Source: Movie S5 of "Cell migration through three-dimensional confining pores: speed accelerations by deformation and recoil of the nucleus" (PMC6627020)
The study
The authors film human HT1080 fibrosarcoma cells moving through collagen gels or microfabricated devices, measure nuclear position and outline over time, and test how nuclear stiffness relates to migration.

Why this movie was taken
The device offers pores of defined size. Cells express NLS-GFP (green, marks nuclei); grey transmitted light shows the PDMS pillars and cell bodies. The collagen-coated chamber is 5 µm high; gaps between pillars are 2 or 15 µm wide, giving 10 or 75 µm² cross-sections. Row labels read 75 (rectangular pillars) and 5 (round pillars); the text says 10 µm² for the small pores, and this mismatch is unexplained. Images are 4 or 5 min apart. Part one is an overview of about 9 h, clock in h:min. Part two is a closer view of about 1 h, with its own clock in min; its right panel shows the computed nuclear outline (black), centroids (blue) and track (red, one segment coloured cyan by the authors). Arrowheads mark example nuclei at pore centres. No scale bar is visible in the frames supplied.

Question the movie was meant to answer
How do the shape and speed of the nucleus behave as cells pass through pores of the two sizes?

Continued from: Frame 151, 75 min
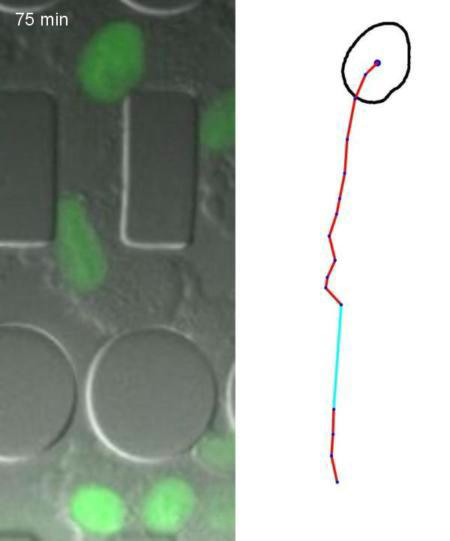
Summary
HT1080 cells explore openings with flexible cytoplasm, then bring the bulkier nucleus through, probably by actomyosin pulling or rear contraction. In the overview (00:00–09:00), nuclei cross wide gaps in both directions, mostly oval, though some linger or bend against pillars. At small pores they taper and wait, then either withdraw or snap through: an hourglass at the centre at 00:30, 03:30 or 06:25 lies beyond the pore one frame later.

The closer view follows one nucleus through both openings. Nearly round at 0 min, it becomes a teardrop by 10 min, while its bulk remains outside the small pore. NLS-GFP haze appears ahead at 15 min, then the nucleus jumps about 23 µm by 20 min and rounds up beyond. Its NLS-GFP drops by nearly half while the cytoplasm brightens, then returns to the nucleus by 45–50 min, suggesting rupture and repair. The nucleus then crosses a wide gap, central at 55 min, with one side flattened against the wall. It leaves by 65–75 min without a burst, its flank briefly dented by a pillar corner.

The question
Largely answered for shape, less so for speed. In small pores nuclei narrow at the front, slow or wait, then leave in one step and promptly round up. The tracked nucleus goes from about 1.2 to 0.9 µm/min (0–15 min), then about 4.6 µm/min (15–20 min). Four overview nuclei do likewise, covering about 15–20 µm in the 5 min after pinching (00:30, 03:30, 03:50, 06:25), against 2–6 µm in the step before. In wide gaps nuclei stay broad, moulded at most by one wall, and usually advance 1–10 µm per 5 min; the tracked one takes about 1.2–1.7 µm/min with no exit burst. Yet one nucleus moves about 19 µm in 5 min into a wide gap without narrowing (03:45–03:50), so a fast step does not require release from squeezing. Few nuclei, 5-min sampling and a scale inferred from the gap width prevent a firm rule or proof that stored strain drives the burst.

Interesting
1. NLS-GFP leaves and re-enters the nucleus around small-pore passage (15–50 min; 02:05–02:55), probably envelope rupture and resealing within about 30–50 min. Rupture is not obligatory: the 06:25–06:30 crosser keeps its brightness. Fairly confident for the tracked nucleus. Test with cGAS and ESCRT-III (CHMP4B) reporters, confocal z-stacks, and CHMP4B depletion, which should delay recovery.

2. Cells that leaked at a small pore leak again in wide gaps without being squeezed. One drops its nuclear signal abruptly at 02:30, 04:20 and 06:10, with slow recovery after the first two; another, which leaked at 02:05, does so at 03:30–03:40. Repeated rupture is known from other work (PMC9512039); a weakened lamina reopening under cytoskeletal load is a guess. Moderately confident of the repeats. A nucleus that gathers from diffuse signal and later trails a lobe (06:45–07:55) may be related. Test by imaging lamins and tracking cells with known pore histories, with and without myosin inhibition.

3. Inserting a nuclear tip does not commit a cell: nuclei back out and use wide gaps (02:05–02:40; 07:30–08:35). Competing protrusions may choose the route, with the nucleus sensing resistance. Confident about the reversals, unsure of the cause. Test with actin and myosin imaging, traction measurements and lamin A/C changes.

